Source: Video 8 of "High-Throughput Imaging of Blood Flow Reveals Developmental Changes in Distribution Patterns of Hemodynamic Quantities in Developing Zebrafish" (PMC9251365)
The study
The authors film red blood cells in living, anaesthetised zebrafish from 2 to 6 days post-fertilization (dpf). From cell tracks and fluorescence they estimate flow speed, vessel diameter, hematocrit (the red-cell fraction of blood), viscosity and wall shear stress in trunk vessels.

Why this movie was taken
It belongs to a validation set of seven 2 dpf fish, used to check the hematocrit and diameter methods against manual cell counts and an endothelial marker. This is fish M1, injected with gata1 morpholino (1 nl, 0.1 mM), a treatment used to vary hematocrit; other fish received control morpholino. Genotype Tg(gata1:dsRed);Tg(kdrl:EGFP): red blood cells carry dsRed (red), endothelial cells lining the vessels carry EGFP (green). One two-colour panel of the mid-trunk to tail region, 80x magnification, head side left and dorsal up by the paper's convention. Recorded at 100 fps for 2000 frames, played at 100 fps according to the caption; the file has fewer frames. A frame counter and clock are printed at upper left. No scale bar.

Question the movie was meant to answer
How many red blood cells circulate in this fish, and where and how do they move through its vessels?

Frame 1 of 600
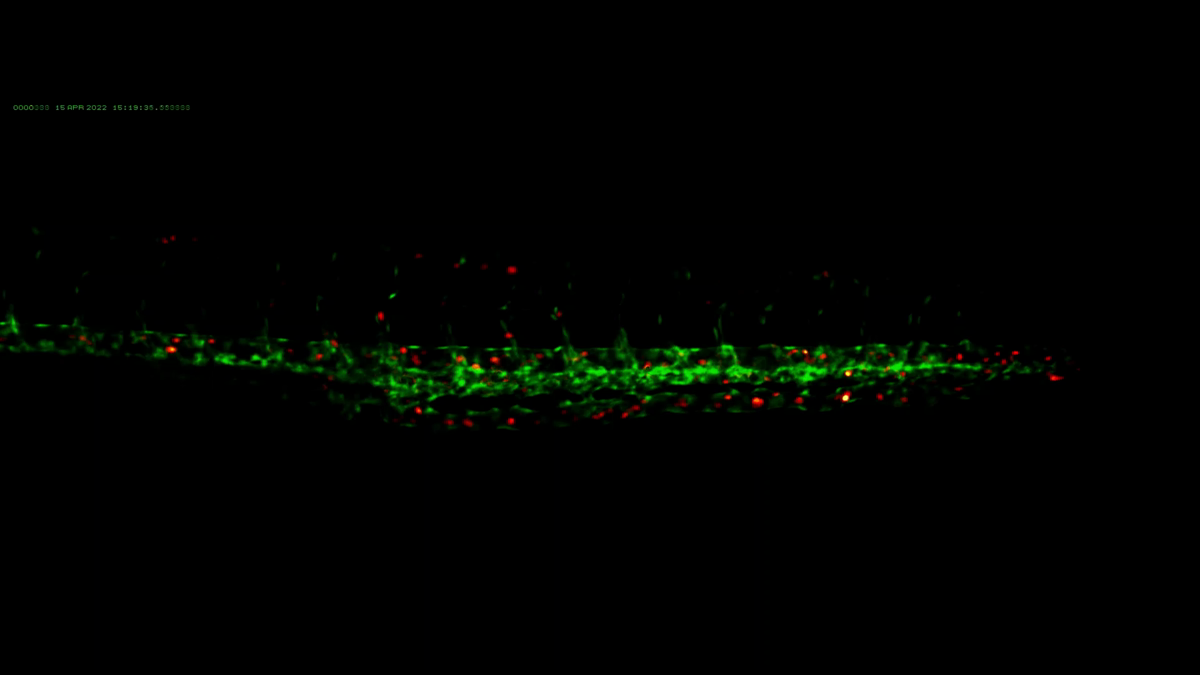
In this 2 dpf tail, the heart (out of view, toward the head) drives red cells tailward through the dorsal aorta. Normally they turn back near the tail tip into the caudal vein and its plexus, while some detour through the intersegmental vessels and the dorsal longitudinal vessel. Endothelial kdrl:EGFP outlines this network: a thin, straight dorsal wall of the aorta, a meshwork of venous channels below it that broadens in the tail, and faint, broken intersegmental vessels.

Gata1 drives erythroid differentiation, so the morpholino should thin the blood and test whether fluorescence-based hematocrit matches manual counts. The dsRed red cells are indeed sparse: roughly 80 to 125 spots, depending on the brightness cut-off, lie mostly separately in the axial vessels, with plasma-filled lumen between them. A control-morpholino fish filmed the same way (C1, Video 6) typically shows over 200. This fits reduced erythropoiesis, though one control cannot size the effect. Because gata1 also drives the reporter, knockdown might dim some cells and lower the count.

Cells occupy the aorta, the ventral plexus and the tail-tip turn, and about ten lie dorsally, so some small dorsal vessels have already opened to red cells. The brightest spots may be overlapping or strongly expressing cells. A single frame cannot separate circulating cells from lodged ones.

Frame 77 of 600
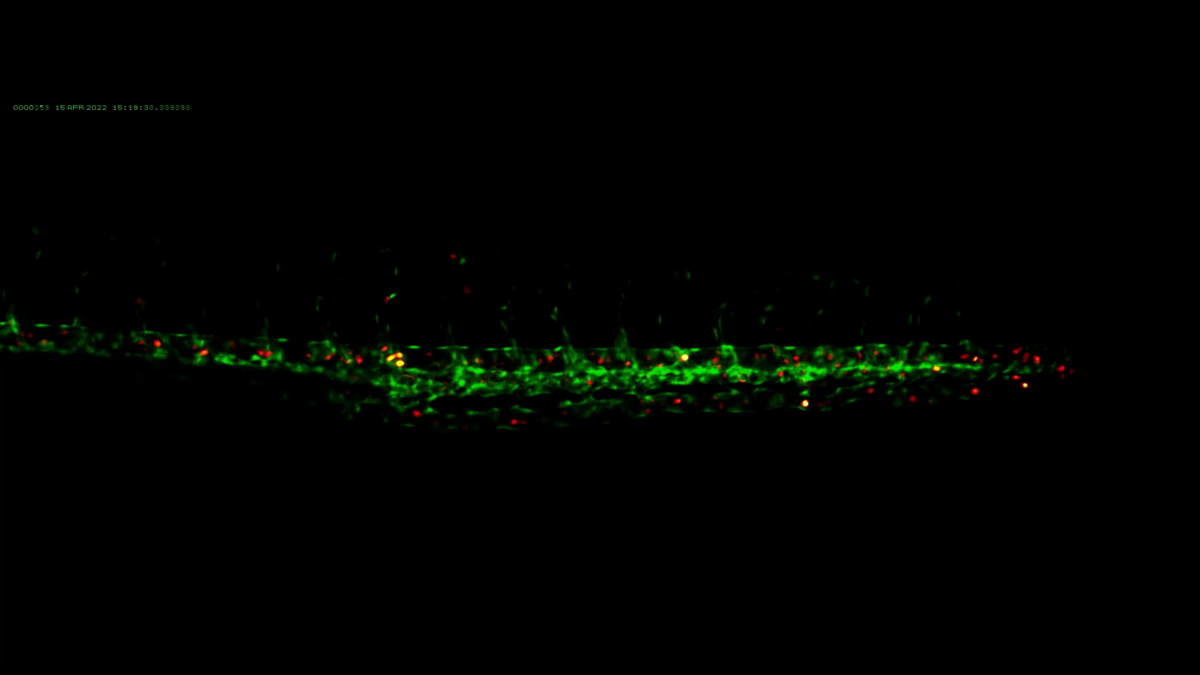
The heart, beating at about 3 Hz, keeps blood circulating through a vessel network that does not visibly change: kdrl-labelled walls hold their positions while dsRed red cells redistribute over about 2.5 s. Aortic cells surge and nearly stop with every beat, and each surge carries them so far that most cannot be matched between widely spaced moments.

On the venous side, two bright cells are slow enough to follow, and both drift headward, the direction of venous return. The ventral one stays compact and advances about six of its own widths, so it is probably a strongly labelled cell or a travelling clump, and it is not lodged. The other moves in alternating steps and pauses just beneath the distal aorta, as if in a side channel that flows only with each pulse.

The dorsal loops are already working. Near the front of the plexus, red cells climb one intersegmental vessel, cross tailward and run down the next segment to just above the aortic wall; mid-plexus, another completes a similar loop in about 1.6 s. So some segments ascend from the aorta while others drain, with about five dorsal cells at any moment.

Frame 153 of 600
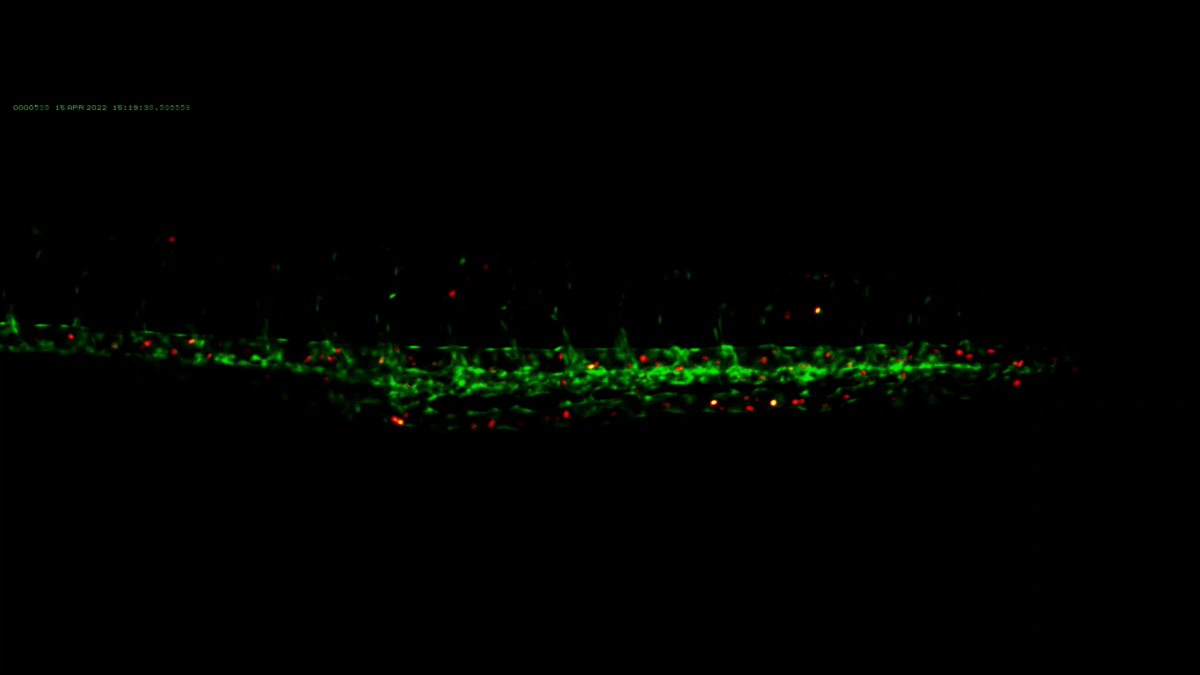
The heart is now visibly sending red cells through the dorsal loop as well as the axial circuit. Near the tail, a dsRed cell leaves the aorta, appears high in an intersegmental vessel's territory, then farther headward at the level of the dorsal longitudinal vessel, and is now lower again. The sampled positions fit one cell climbing, running headward and starting down another segment in about 1.3 s. Other work shows that some intersegmental vessels become veins through secondary sprouts from the posterior cardinal vein; this descent suggests such a drain, though I have not seen the cell reach the vein.

Flow in the caudal plexus remains uneven. The compact ventral cell from earlier still creeps headward, while the second bright cell slips ventrally into what is probably a faster channel, where I lose it. A dim dsRed spot nearby holds its position in most samples, so it may be lodged, or a nonflowing gata1-expressing cell in this blood-forming niche. A raw spot count could therefore slightly overestimate circulating cells.

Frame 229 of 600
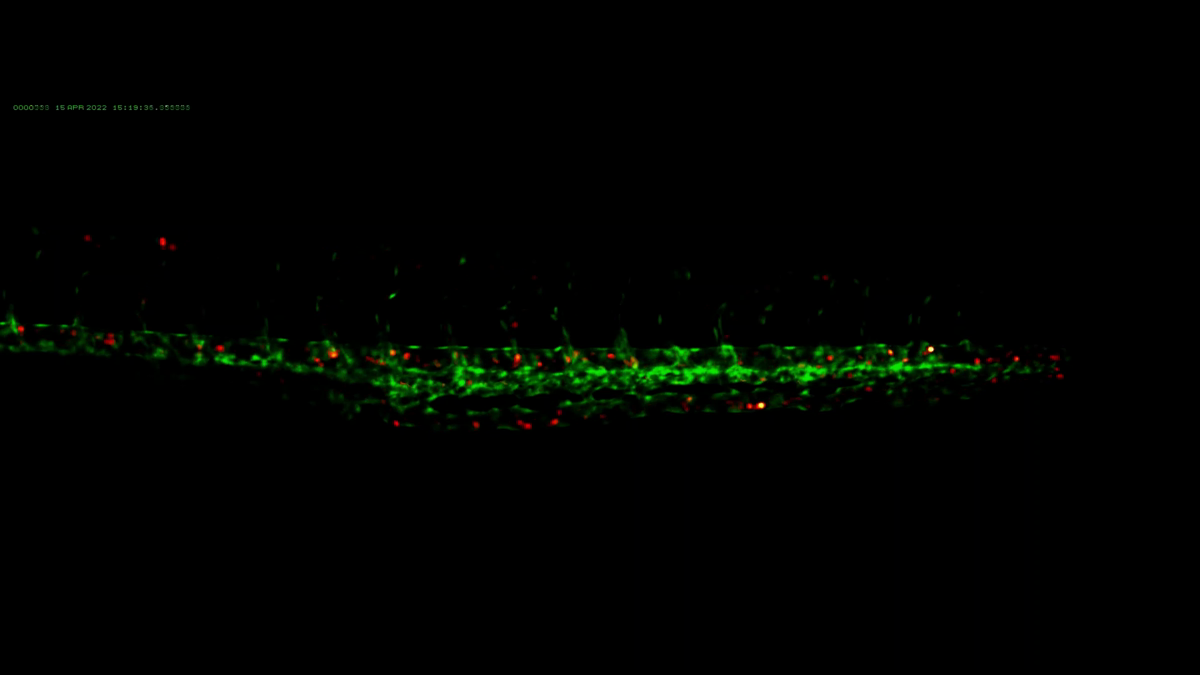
The heart now supplies several dorsal loops at once, though with few cells in each. About midway, two neighbouring intersegmental vessels near the front of the caudal plexus hold dsRed cells at different heights, one just above the aortic wall, while other cells lie near dorsal longitudinal level. By the end, two adjacent cells and a dimmer third lie dorsally in the anterior trunk. Dorsal traffic is intermittent, probably because each thin branch draws single cells from sparse aortic blood, so a single-moment count would represent these vessels poorly. The cell descending near the tail reaches the aortic wall within about 0.1 s and disappears behind it. That fits venous drainage, but I cannot identify it in the vein.

The dim spot beneath the distal aorta, fixed since the start, brightens slightly, edges tailward and is gone by about 6.2 s. It was therefore probably a red cell held in a side channel, not a stationary niche cell.

In the ventral plexus, the compact bright cell slows sharply and advances only about two cell widths in 2.5 s, while nearby cells come and go. Dimmer cells finally lie just headward of it, perhaps passing rather than queuing. Wall contact or a slow side channel would explain its lag better than weak circulation overall.

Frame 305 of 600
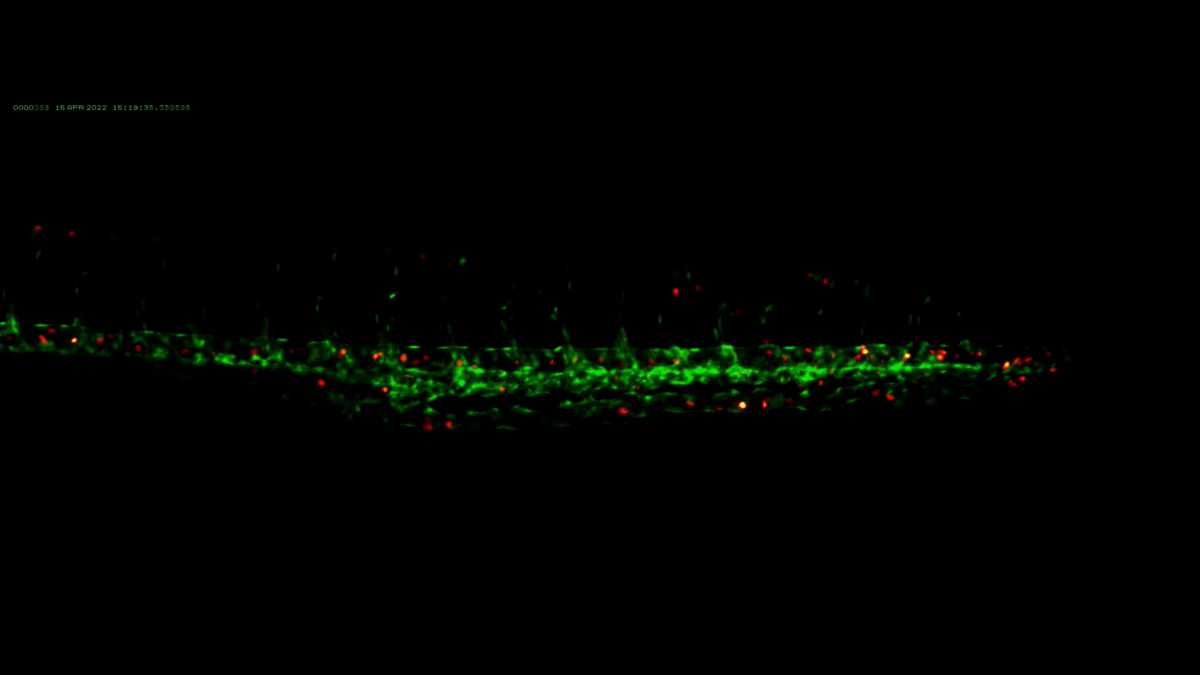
The heart keeps feeding both routes, and one dorsal loop can now be traced from its aortic end. Midway along the plexus, a dsRed cell sits at the dorsal aortic wall, climbs an intersegmental vessel over about 0.8 s, then appears roughly one segment tailward and slightly lower. This fits an arterial ascent, a short crossing and the start of venous descent. The earlier cell ran headward, so the dorsal vessel probably divides its flow according to local pressure rather than having one fixed direction.

At the tail end of the aorta, a bright cell, or cells arriving in succession, appears farther tailward in successive samples by shrinking steps. If it is one cell, it slows toward the turn; pulsatility could contribute. Other cells keep reappearing in the ventral return.

The compact venous cell stalls for nearly 1 s, then resumes creeping headward, while the dimmer cells ahead have gone. Intermittent wall contact or a tight passage probably holds it back, without blocking its neighbours.

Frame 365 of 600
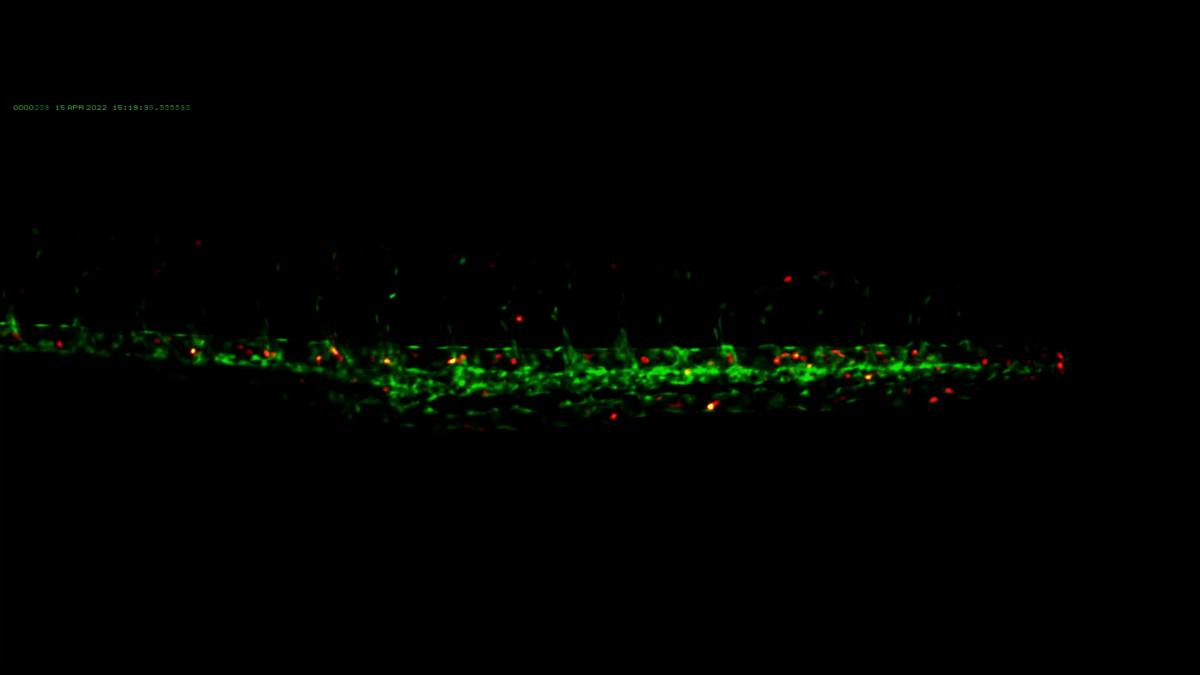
The heart drives a complete dorsal loop near the tail. A dsRed cell appears just above the aortic wall, reaches dorsal level within about 0.3 s, runs headward over the next second, and then turns down the next segment almost to the aortic wall. This repeats the earlier run there, so a lasting pressure difference between neighbouring segments probably sets local direction. In the anterior trunk, another cell climbs just as quickly.

Mid-plexus, the cell that had crossed tailward completes its descent to the aortic wall within the first 0.3 s. A different cell then approaches headward from the next segment and descends a neighbouring limb. Both routes support draining vessels fed from either side.

In the ventral plexus, the compact cell creeps headward throughout, about four to five widths in 2 s. Nearer the tail, a bright spot shifts ventrally across the kdrl-labelled band below the aorta within about 0.2 s, then stops. It could have entered a short aorta-to-vein connection and been held there, but overlapping vessels could give the same appearance. Flow in nearby channels continues, so the circulation is not blocked.

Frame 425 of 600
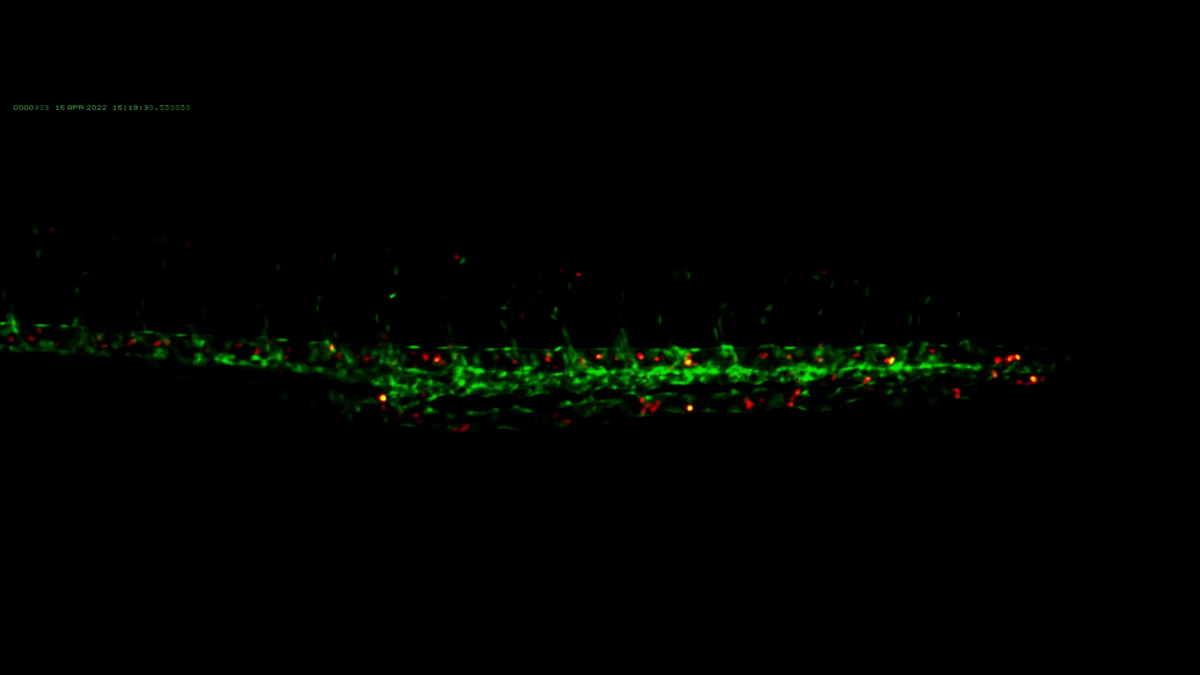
The heart's output now reaches the venous side visibly. At the tail tip, bright dsRed cells move tailward along the distal aorta in shortening steps, linger at the tip, drop ventrally, then lie headward in the return channel. They cover this distal stretch and make the artery-to-vein turn in about 1 s, slowing where direction reverses. More red cells then accumulate in the ventral plexus over the last 0.7 s or so, often in small groups, until roughly twice as many lie there as just before. Probably an uneven batch of sparse cells is spreading into wide, slow channels. That is a redistribution within one circulation, not a change in hematocrit.

Near the front half of the plexus, a cell climbs an intersegmental vessel in about 0.3 s and runs headward to the next segment. Farther tailward, others climb and run tailward before descending. The dorsal vessel thus carries blood in opposite directions in different segments. Dorsal traffic then nearly empties before single cells return.

The compact venous cell advances headward about three widths while others populate channels around it, again pointing to local drag.

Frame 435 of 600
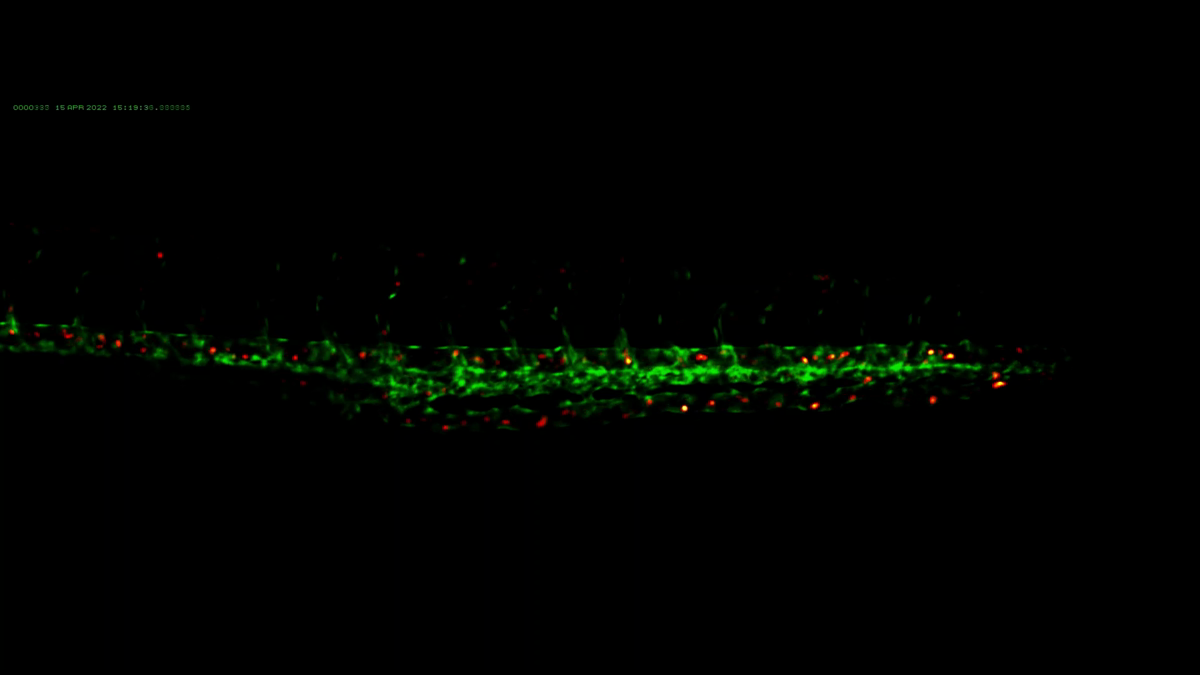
The heart delivers a distinct pulse, and red cells respond across the circuit within about 0.3 s. At first, flow wanes: aortic cells in the trunk almost stop and slip slightly headward, those near the tail creep tailward, and return cells beneath them slow to a fraction of their later speed without stopping. Both streams then accelerate in opposite directions, and a bright group at the tail tip turns from artery into vein within about 0.1 s. This fits late diastole followed by systole. The shortening steps I blamed on the turn may therefore have been largely this pulse phase.

Near the front of the plexus, a dsRed cell descends an intersegmental vessel, slowly then faster, almost to the aortic wall, while another climbs the neighbouring headward segment. This is further support for a draining limb, although I cannot see which axial vessel the cell joins.

The compact venous cell shifts less than its own width despite the surge, so local drag still dominates. Another dsRed cell beside the tail-tip turn stays fixed while cells rush past, so it is held there for now, perhaps only for a few beats.

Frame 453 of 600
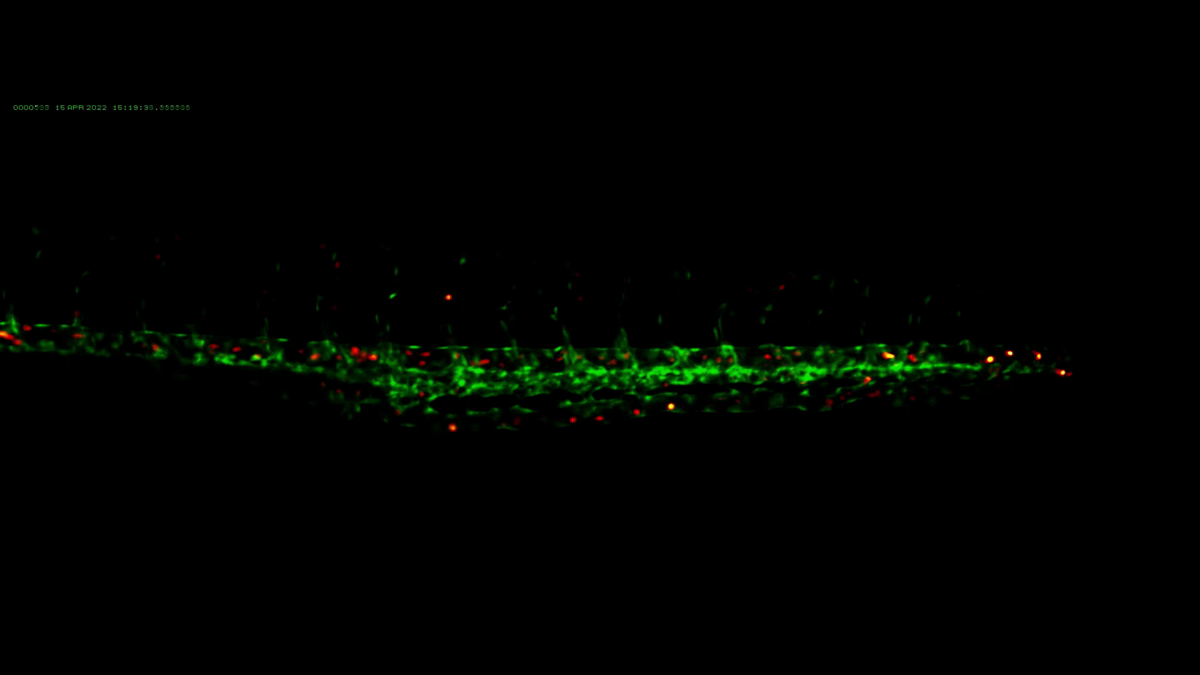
The heart completes nearly two more beats in 0.6 s. After each surge, red cells in the trunk aorta slow, stop and slip a fraction of a width headward, while those in the distal aorta still creep tailward; all then accelerate within 0.1 s. Successive surges come about a third of a second apart, which puts the heart near 3 Hz. Elastic recoil of the aorta, or runoff into the veins, might explain the residual distal flow.

Near the front of the plexus, two dsRed cells climb one intersegmental vessel in succession. The leader crosses one segment tailward and descends, pausing and then dropping with the new pulse. It follows the same limb that drained a cell a beat earlier, which strengthens the case for a dedicated draining segment there. An anterior trunk cell also descends.

The cell held beside the tail-tip turn is carried off about 0.25 s in, so it had been trapped for roughly 0.7 s, about two beats. The cell that had dropped below the aorta farther headward remains fixed, and the compact venous cell advances about two widths.

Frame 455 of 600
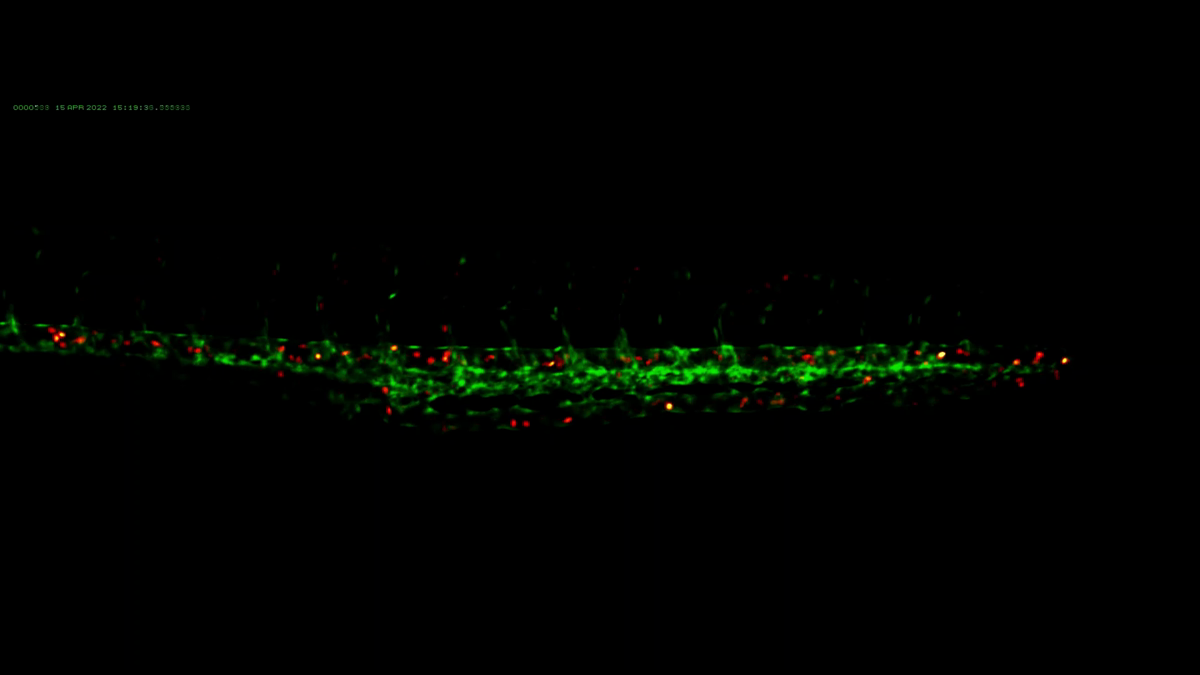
The heart's systolic push is already fading, but arteries and veins lose it at different rates. Over about 0.07 s, aortic dsRed groups in the trunk and near the tail leap tailward, then advance only about a quarter to two-fifths as far in the second half. Cells in the ventral plexus run headward and keep roughly 70% of their step, and those just past the tail-tip turn slow even less. An uneven frame interval could not explain this difference. So the axial vessels surge together but do not slow together, probably because compliant, wide venous channels store part of the pulse and release it later.

Near the front of the plexus, the draining cell descends almost steadily to just above the aortic wall, and another appears to descend the neighbouring headward segment. Their continued descent as aortic flow fades fits venous drainage, though I still cannot see them join the vein.

The compact venous cell advances only about a third of its width, and the cell held below the aorta stays fixed, even near peak flow.

